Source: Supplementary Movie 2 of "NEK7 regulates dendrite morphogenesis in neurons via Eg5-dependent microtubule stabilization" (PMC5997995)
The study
The authors culture mouse hippocampal neurons, deplete or inhibit NEK7 and Eg5, proteins known from cell division, and test what this does to dendrites and their microtubules.

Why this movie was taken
One proposed model is that motors move short microtubules along dendrites, so the authors marked microtubules to test this directly. Neurons were transfected at 3 days in vitro with EOS-α-tubulin (green, labels tubulin) and filmed at 9 days. No knockdown or drug is mentioned. Part of the green signal in a dendrite was bleached with light; the dimmer stretch in mid-dendrite is presumably this area, already bleached in the first frame. Single panel, spinning-disc microscope; the cell body lies off to the left. The description gives 10 s between frames and 15-20 min in total, but 205 frames at 10 s would be about 34 min, so the exact timing is unsure. No clock or scale bar; the methods give 0.14 µm per pixel for EOS imaging.

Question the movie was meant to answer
What happens to the bleached area and the labelled tubulin around it over time, and does anything move along the dendrite?

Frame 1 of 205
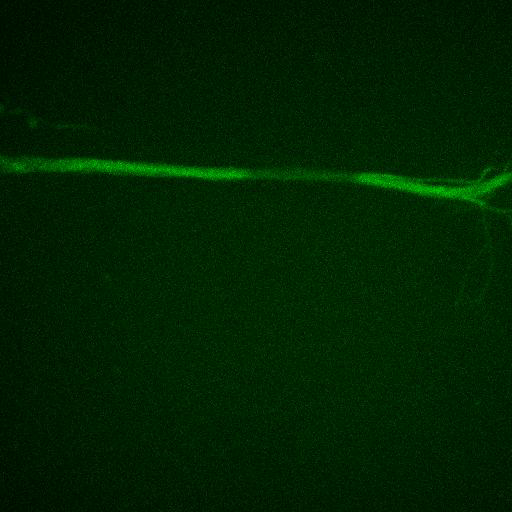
The dendrite of this mouse hippocampal neuron is held open by a bundle of microtubules, which also serve as tracks for cargo. In mammalian dendrites these are known to be of mixed polarity, to exchange subunits with a pool of free tubulin dimers, and to be held together by crosslinking proteins. Motors such as kinesins and dynein can in principle slide microtubules past one another, and Eg5, known from the spindle, may drive or restrain such sliding. EOS-α-tubulin labels both polymer and free dimers, so the bleached stretch acts as a mark on the lattice. If the whole bundle slides, the mark should shift; if short microtubules travel, bright pieces should cross it; if subunits exchange, it should refill in place; free dimers should diffuse in quickly.

At the start, labelled tubulin fills the shaft on the cell-body side and again distally, up to a fork with finer branches. Between them the dendrite continues, still faintly labelled, so the shaft looks unbroken. The fairly abrupt borders suggest that much of the tubulin is in polymer, since free dimers would probably blur them within seconds to minutes. The residual signal could be unbleached polymer or dimers that have already diffused in. One frame cannot show movement.

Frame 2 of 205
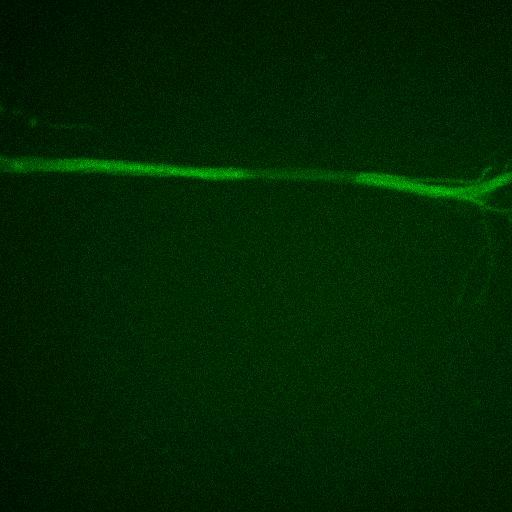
The microtubule bundle holds its place over this single interval, nominally 10 s. Both borders of the bleached stretch stay essentially where they were and equally abrupt, the stretch itself does not clearly brighten, and no labelled piece enters it from either side.

Free tubulin dimers diffuse several micrometres in that time in other cells, so borders this stable support the earlier view that most of the contrast comes from tubulin locked into polymer. Any fast mixing of the free pool was probably either too small to see or largely over before filming began, which would also explain some of the faint residual signal. One step cannot exclude slow sliding or subunit exchange, which would take minutes to show, and a single short microtubule might be too dim to detect here. The thin branches beyond the fork also keep their arrangement, with only slight wavering in the faintest ones.

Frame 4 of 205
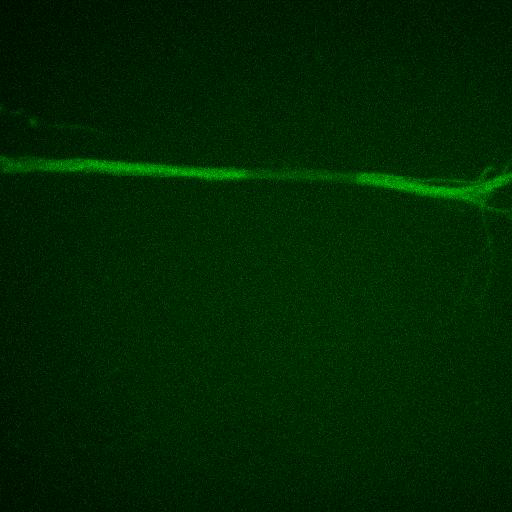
The bleached mark still sits where it was after another nominal 20 s. Both borders keep their position and sharpness, the stretch shows no clear refilling, and no labelled piece crosses it, so the lattice on either side is not visibly sliding along the shaft. This is still too short to rule out slow sliding or subunit exchange.

The one part that changes is the shaft nearest the cell body. There a brighter patch 1-2 µm long, lying in a dimmer region, edges roughly half a micrometre toward the cell body and then loses its outline by this frame, while the outline of the shaft around it holds. Labelled tubulin probably redistributes locally, for example as microtubules shift within the shaft or an organelle moves in beside them, and a small focus change could contribute. Because the patch fades almost where it started and cannot be followed along the shaft, it is not evidence of a transported microtubule.

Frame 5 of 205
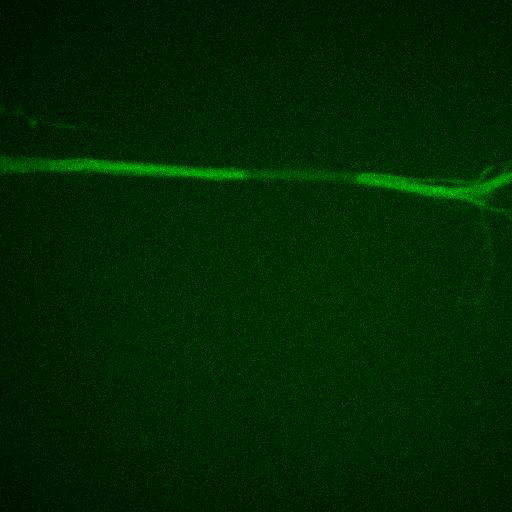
The microtubule bundle is still fixed along the dendrite after another nominal 10 s. Both borders of the bleached stretch keep their place and sharpness, the stretch does not refill, and no labelled piece crosses it, so neither bulk sliding nor fast subunit exchange shows yet.

Nearest the cell body, the brighter patch that faded one frame ago does not return, and the shaft around it keeps its outline. Whatever dispersed the patch, the bundle itself did not rearrange visibly.

The fine processes near the fork do not change beyond the flicker between frames. They and the main shaft therefore hold their arrangement together, perhaps through crosslinking within the bundle and attachment of the dendrite to its substrate.

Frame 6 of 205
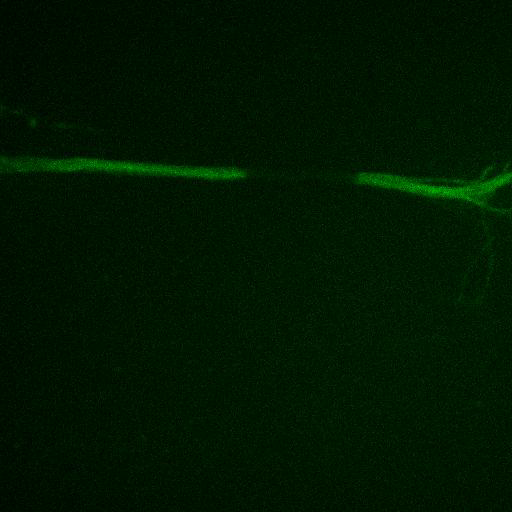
The dendrite has most likely just been bleached again. The faint labelled tubulin left in the mid-dendrite stretch drops by about 85% within one interval, while both borders stay in place and sharp. The labelled shaft on the cell-body side loses about 30%, the shaft near the fork only 10-25%, and the background also dims by nearly half, so the imaging settings may have changed, but the stretch loses by far the largest share. Microtubule disassembly is an unlikely cause: it would have to empty the whole stretch at once and stop exactly at the old borders. The bundle is probably still there, only dark.

Frames 1 to 5 are therefore probably not a clean record of recovery, and refilling is better judged from here. The earlier residue could be erased, so it was ordinary label, but whether it sat in polymer or in mobile dimers cannot be told yet. Light that switched EOS off, or free dimers that diffused through the beam and were bleached, could both explain why the flanks dim too. No sliding or labelled fragment is visible, and a short microtubule crossing this darker gap should now be easier to detect.

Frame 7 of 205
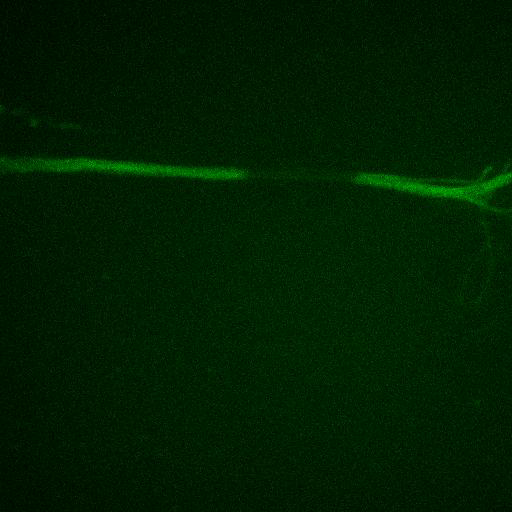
The bleached bundle stays in place one interval after the probable second bleach, but labelled tubulin is already returning to it. Signal in the gap about doubles, from roughly 7% to 13% of the flanking shaft, while the flanks themselves hardly change. The gain is real, although the background brightens as well, and it is equal along the whole stretch.

Labelled free dimers diffusing in from both sides could do this, since they would spread thinly and evenly within seconds, whereas polymer growth or sliding should advance from the borders. EOS molecules recovering from a reversible dark state would give the same even pattern; such photoswitching is a known source of false recovery for other fluorescent proteins (PMC4169462). Both borders keep their positions and no labelled fragment enters the gap, so most label is still held in polymer that neither slides nor exchanges quickly.

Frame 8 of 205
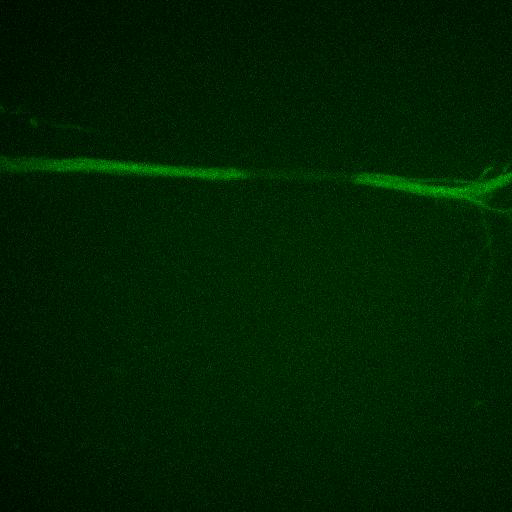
The bleached microtubules stay in register with their neighbours for another nominal 10 s while the gap goes on brightening. Both borders hold their place and no labelled fragment enters the gap, so there is still no sign of sliding or short-microtubule transport.

Signal in the gap rises from about 13% to 18% of the flanking shaft, and it gains along its whole length rather than advancing from either border. The flanks now gain slightly as well. Labelled free dimers spreading in from the rest of the dendrite, the first of them perhaps joining dynamic microtubule ends, would raise gap and flanks together, and so would EOS molecules leaving a dark state. The gap remains far dimmer than the flanks, so most of the lattice has not been replaced.

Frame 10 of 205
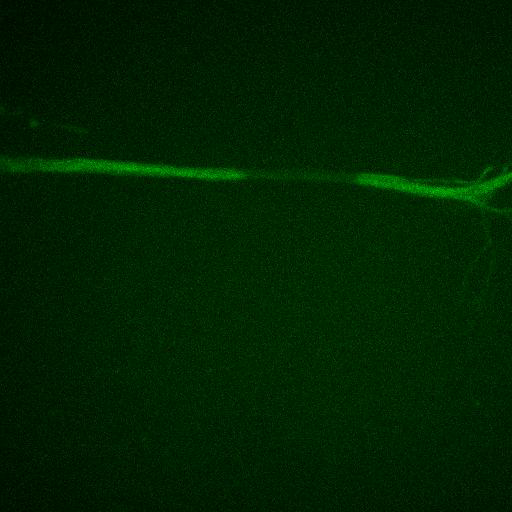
The microtubule lattice remains in register, and the refilling noted earlier continues. Signal in the gap climbs from about 18% to 22% of the flanking shaft, again evenly along its length, while the shaft on either side also recovers slightly. An even rise fits a mobile pool of dimers, incorporation at scattered microtubule ends, or EOS leaving a dark state; it does not fit polymer pushing in from the borders.

Both borders stay put and no fragment enters the gap. Some 40 s nominally after the second bleach, this argues against bulk sliding at the speeds of fast cargo motors, but Eg5 slides microtubules at only tens of nanometres per second in vitro, so its effect would still be barely detectable.

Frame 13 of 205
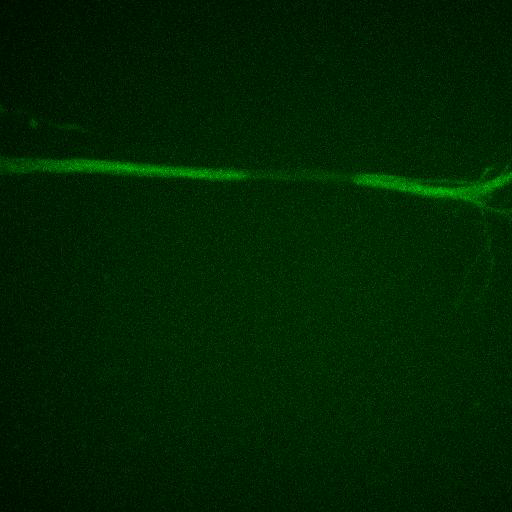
The bundle remains in register over another nominal 30 s, and the bleached gap keeps both its length and its place. The labelled ends on its two sides lie within about 0.2 µm of where they were, so microtubules are neither growing nor sliding into it visibly from either side.

Signal within the gap still rises, but more slowly, and the flanking shaft on both sides gains a similar or larger absolute amount. The brightening is therefore shared by the whole dendrite, as a dimer pool evening out or EOS leaving a dark state would make it, and is not confined to the bleached stretch. No separate labelled fragment crosses the gap, so most of the lattice is still the original bleached polymer.

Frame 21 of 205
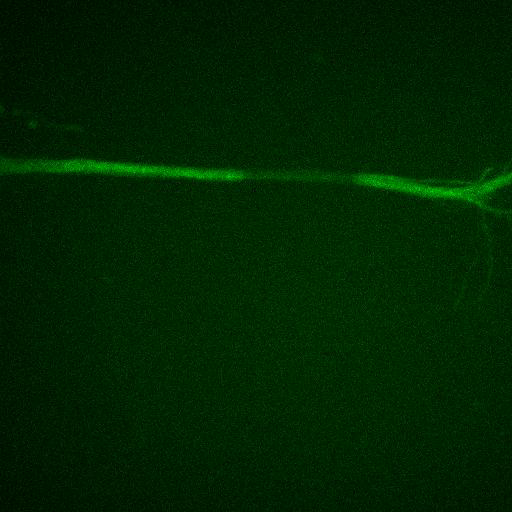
The bundle stays anchored over another nominal 80 s while the gap continues to brighten evenly in place. Its signal reaches about 28% of the flanking shaft, up from 23%, and most of the gain since the second bleach came in the first 90 s or so. The flanks also regain what they lost at that bleach, and they do so more slowly than the background, so the recovery belongs to the labelled tubulin. Redistributing dimers, exchange at dynamic microtubule ends and EOS leaving a dark state could all contribute; the large remaining contrast is probably long-lived polymer.

Both borders hold their place. At 20-40 nm/s, typical of Eg5 in vitro, a coherently sliding bundle should have moved roughly 3-6 µm since the second bleach at the nominal timing, or more than 1 µm at the shorter timing. No such shift is visible, so bulk sliding at those speeds is unlikely here. Slower sliding, or a few microtubules moving within a fixed bundle, remains possible.

Nearest the cell body, a slight bulge in the labelled shaft stays in place, so it probably reflects local bundle shape, not a transported microtubule.

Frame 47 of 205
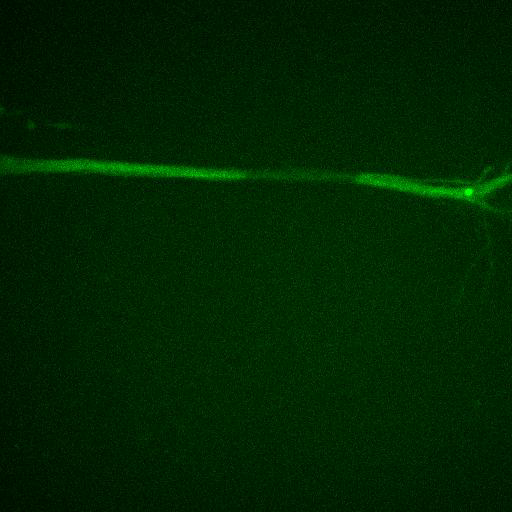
The microtubule bundle stays anchored for another nominal 260 s: both borders of the bleached stretch hold their positions relative to the fork. Some 3-7 minutes after the second bleach, depending on the true timing, this strengthens the case against coherent sliding, even at the slow speeds Eg5 reaches in vitro. The gap gains a little more, to about 31% of the flanks, and levels off partway through, so its mobile share has nearly equilibrated while most of the polymer remains bleached.

The new event is a compact, round body, brighter than the bundle, that arrives from the distal side. Nominally 20 s ago it was at the far edge of view, just beside the main branch; one interval later it had run 5-6 µm onto that branch, and it now sits in the fork. Movement of at least 0.5 µm/s points to motors. Its shape and brightness do not fit a short microtubule. It is probably an organelle, such as an autofluorescent lysosome or one carrying EOS-tubulin for degradation, though a tubulin aggregate is possible.

Meanwhile the beaded neurite beside the proximal shaft draws its outer bright stretch back by about 1.5 µm, by slow retraction or bending.

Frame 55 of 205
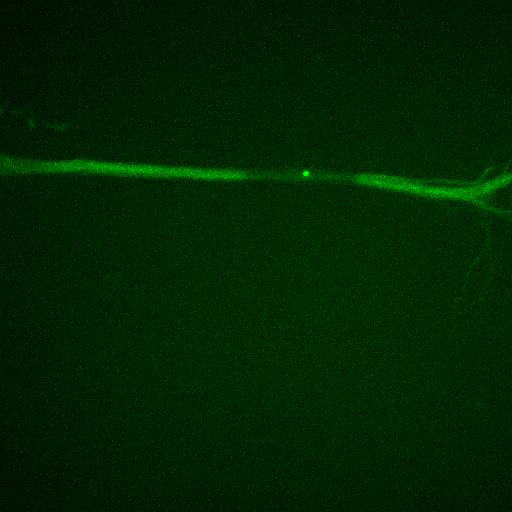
The compact body seen at the fork is now being carried toward the cell body, almost certainly by motors on the dendrite's microtubules. It barely leaves the fork at first, then runs quickly through the labelled distal shaft, pauses for about 20 s just inside the bleached stretch, and continues more slowly to mid-gap. If the published pixel size and nominal timing apply here, it averages about 0.7 µm/s in its fastest intervals and about 0.3 µm/s later. Such directed, stop-and-go travel fits an endosome or lysosome moved by dynein, or by a kinesin on minus-end-out microtubules, and is far faster than Eg5 sliding. Its round shape and brightness still argue against a short microtubule, though they do not prove its identity.

Because it keeps moving within the gap, the bleached microtubules there are probably intact, working tracks. Both borders hold their positions as it passes, so cargo moves over an anchored lattice, which shows no clear further refilling.

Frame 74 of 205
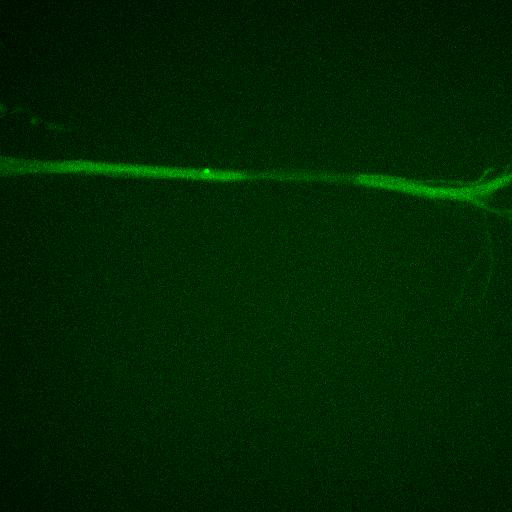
The compact body crosses the bleached stretch and then shuttles back and forth across the border toward the cell body, as cargo pulled by opposing motors on a fixed track would. It covers nearly 7 µm of the gap in a nominal 30 s, then jumps about 7 µm in one interval into the labelled proximal shaft. There it reverses and travels almost 12 µm back toward the fork over 50 s, returning well into the gap. Two shorter to-and-fro swings of 3-5 µm follow near the border before it runs about 9 µm toward the cell body in the last 20 s, near 0.5 µm/s if the published pixel size applies, and ends some 5 µm inside the proximal shaft.

Such reversals need either opposing motors or one motor switching between microtubules of opposite polarity. In other dendrites, about half of the microtubules point each way (PMC5746200), and dynein supports movement of late endosomes in both directions (PMC10035078). The turning may cluster near the border by coincidence, although light damage to the tracks cannot be excluded.

Both borders hold as the cargo crosses them, so it does not visibly drag the bundle along, and the gap does not clearly gain on its flanks. A few fainter specks appear briefly in the proximal shaft, but cannot be followed reliably.

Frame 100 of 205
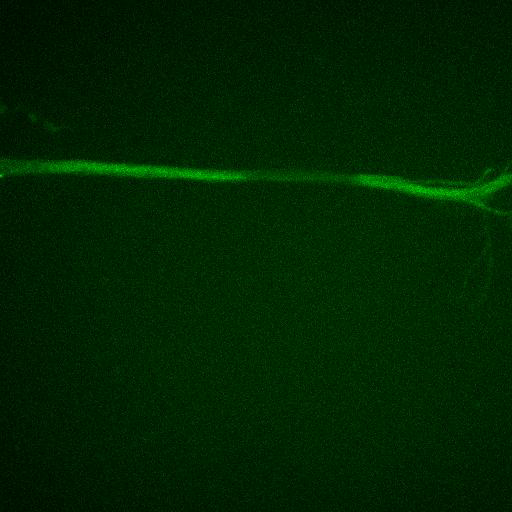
The compact body is carried on toward the cell body, again in an alternating pattern that fits motors engaging, reversing and stalling on a fixed track. In the first nominal 40 s it makes one more reversal of about 4 µm and gains only about 3 µm overall. It then runs roughly 18 µm in the next 50 s, averaging nearly 0.4 µm/s if the published pixel size applies. It slows sharply in the dimmer shaft nearest the cell body, where it steps back by about 1 µm and shifts slightly across the shaft's width, perhaps changing tracks or passing an obstacle. It then moves on and is gone by frame 90, probably carried out of view. A bright spot now at the edge of view could be the same body reversing or another one.

The tubulin lattice stays anchored meanwhile. Some 7-16 minutes after the second bleach, the borders have shifted by no more than about 1 µm, so any coherent sliding is probably below 2-3 nm/s, well under Eg5's speed in vitro. The gap remains far dimmer than its flanks, so most of its polymer has not been replaced.

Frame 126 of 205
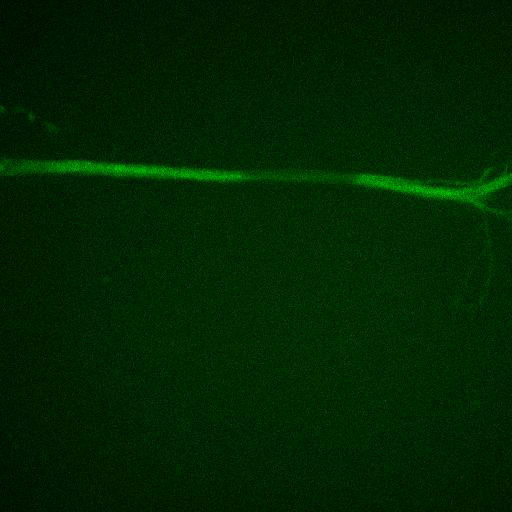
The microtubule lattice stays anchored over another nominal 260 s, with no clear movement or refilling beyond the flicker. Both bleach borders hold their places relative to the fork, now roughly 9-20 minutes after the second bleach depending on the true timing. The natural step from dimmer to brighter shaft near the cell body also stays put, so the stability does not rest on the bleached mark alone.

The gap is still traced faintly along its whole length, whereas it had almost vanished at the second bleach. Some labelled tubulin has therefore probably entered, by dimer diffusion and limited subunit exchange, but most of the polymer remains unreplaced. No labelled fragment is seen crossing.

The bright spot at the cell-body edge of view is gone nominally 40 s later and does not travel back along the dendrite, so it offers no support for the cargo having reversed into the shaft. Slight brightenings in the proximal shaft cannot be followed as transport.

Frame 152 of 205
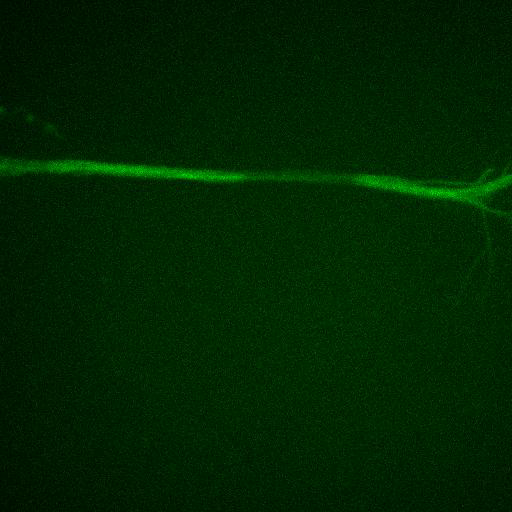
The microtubule bundle stays anchored for another nominal 260 s, and its polymer still turns over too slowly to erase the mark. Both borders keep their distance from the fork, now roughly 11-24 minutes after the second bleach. A shift of up to about 1 µm could be missed, so any coherent sliding is probably below 1.5 nm/s, although a few microtubules moving within the bundle would escape this limit.

The gap keeps its faint trace but does not clearly gain on its flanks. In other neurons, labile microtubules exchange subunits within minutes while stable ones persist for hours. The early gain followed by little change would fit a minor labile fraction beside a large stable one, probably protected by microtubule-associated proteins, though no marker here tests this. No fragment or new cargo is seen crossing.

At the cell-body edge of view, a small brighter patch appears in the shaft within about a minute at the start of this interval and then stays put. It may be an organelle that has arrived and stopped, or the bundle shifting in depth. The hanging process below the fork keeps its two crossing strands.

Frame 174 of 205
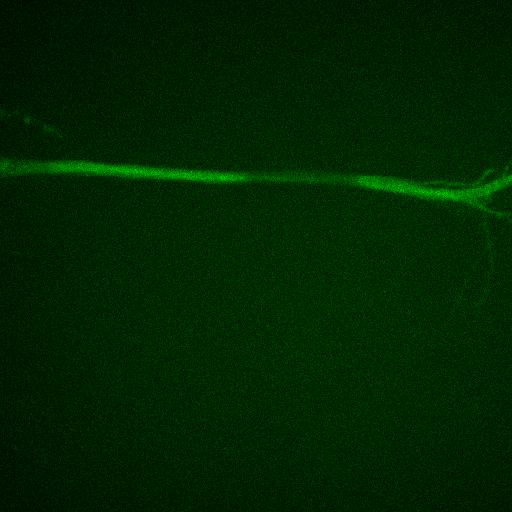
The microtubule bundle does not visibly change over another nominal 220 s. Both bleach borders and the natural step in labelling near the cell body keep their places to within the flicker, now roughly 12-28 minutes after the second bleach. The longer wait tightens the limit on coherent sliding only a little, to about 1.4 nm/s, or 0.6 nm/s if the nominal timing is right. The gap does not clearly gain on its flanks, so the polymer there still appears to be mostly long-lived.

The thin, beaded neurite beside the proximal shaft bends its outer part further toward the dendrite. Its beads keep their order and nearly their spacing, so they are probably varicosities of a fine axon or dendrite that moves as a whole, rather than travelling cargo. The small brighter patch in the shaft at the cell-body edge of view stays where it was, so it is no evidence of transport along the shaft.

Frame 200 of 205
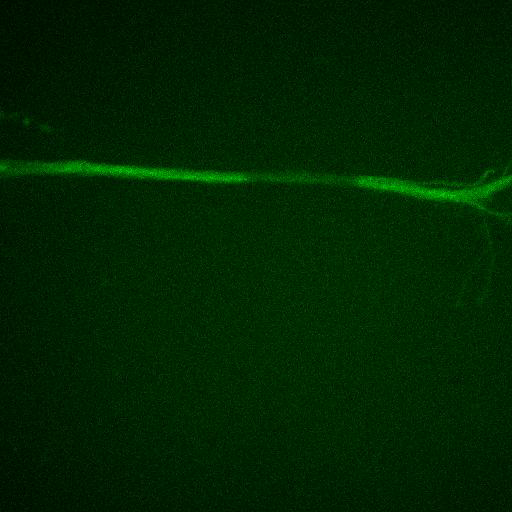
The microtubule bundle is still anchored after another nominal 260 s. Both bleach borders stay abrupt and within about half a micrometre of their earlier places relative to the fork, now roughly 14-32 minutes after the second bleach. The gap gains nothing clear on its flanks and no labelled fragment crosses it, so most of its polymer is still the original, long-lived lattice.

Together with the cargo that ran through the gap earlier, this points to a dendrite whose microtubules serve as fixed tracks, probably held by crosslinkers. Eg5 could be one of them, acting as a brake rather than a transporter, but nothing is inhibited here to test that. Sparse short microtubules moving inside the bundle could still be hidden by the dense label.

The beaded neurite beside the proximal shaft does move. Since the first minutes its outer bright stretch has drawn back by nearly 4 µm and swung toward the dendrite, while its main bead has shifted by only about 1 µm. Slow retraction or bending of its end is likely, although a change in depth could contribute. The hanging process below the fork keeps its two-stranded form.

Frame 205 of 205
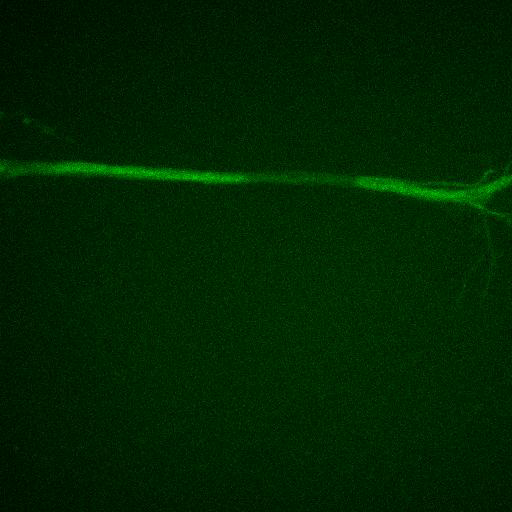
The microtubule bundle shows no visible change over the last nominal 50 s. Both bleach borders end in register with the fork, and the gap stays faint with no labelled fragment crossing it. The beaded neurite stays drawn back and tilted toward the dendrite, so its end has not recovered its early position.

Roughly 15-33 minutes after the second bleach, then, this dendrite has neither shifted its lattice detectably nor replaced most of its polymer. A large stable microtubule population, probably anchored by crosslinkers, carries a smaller exchanging fraction and dimer pool, while the only clear long-range traffic was the compact, motor-driven body, probably an organelle. This argues against wholesale microtubule transport at this stage. It does not exclude rare short microtubules hidden in the dense label, or sliding at younger stages. It would fit Eg5 acting as a brake, but without inhibition its role remains untested here.

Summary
This dendrite works as a fixed microtubule track on which cargo moves. EOS-α-tubulin marks polymer and free dimers, and the bleached stretch tests whether the lattice slides or exchanges subunits. The stretch is already dim in frame 1 and nearly vanishes at frame 6 (nominally 50 s), probably through a second bleach. Its signal then rises evenly along its length, from about 7% of the flanking shaft to 28% by frame 21 (3.3 min) and 31% by frame 47, and creeps to about 34% by frame 205 (34 min nominally, perhaps 15-20 min in reality). This fits an early contribution from dimers, dynamic microtubules or reversible dark states beside mostly long-lived polymer. Both borders stay in register with the fork. Meanwhile a compact body, probably an organelle, enters view beyond the fork at frame 45 (7.3 min) and reaches the gap at frame 51. It shuttles across the border nearer the cell body during frames 59-73, then runs toward the cell body and is last seen at frame 89 (14.7 min). Motors probably carried it over this anchored lattice.

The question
The bleached area stays in place, brightens early, and never regains the level of its flanks. Frames 7, 21, 126 and 205 show this best. The borders move by no more than about 1 µm, so coherent sliding is probably below 1.5 nm/s, and no labelled fragment is seen crossing. In another movie of the paper, a photoconverted EOS-tubulin stretch also keeps its edges for nearly 4 min, while free EOS largely disperses within a minute. Something does move: the compact body (frames 45-89), but its shape and brightness argue against a short microtubule. The movie clearly answers whether the bundle moves as a whole, but only partly whether short microtubules travel, because dense label could hide single ones. The unsure timing and the probable second bleach limit exchange rates. With nothing depleted, it says nothing direct about NEK7 or Eg5.

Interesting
1. The compact body makes net progress toward the cell body in runs of about 0.3-0.7 µm/s, if the pixel size and nominal timing apply, but reverses repeatedly, once by almost 12 µm. It may be a lysosome or endosome. Dynein supports two-way movement of late endosomes in dendrites (PMC10035078), where microtubules point both ways (PMC5746200), so one motor changing tracks could explain the reversals, as could opposing motors. Directed transport is very likely, but its identity is a guess. Lysosome or endosome markers and dynein inhibition would test it.

2. Signal in the gap rises with a half-time of about 50 s (nominal) and then nearly levels off, suggesting a mobile or labile tubulin fraction beside a larger stable one. The flanks, which also dimmed at frame 6, recover at a similar pace. I am sure of the pattern, less of its cause, since a drained dimer pool and EOS dark states would both do this. Bleaching fixed neurons, then adding taxol or low-dose nocodazole in live ones, would separate these.

3. The shaft nearest the cell body is persistently less than half as bright as the next stretch. It may hold fewer microtubules, or organelles may exclude tubulin, but the dendrite could simply lie out of focus. The step is real in the images; its cause is uncertain. Z-stacks with a volume marker, or electron microscopy, would tell.

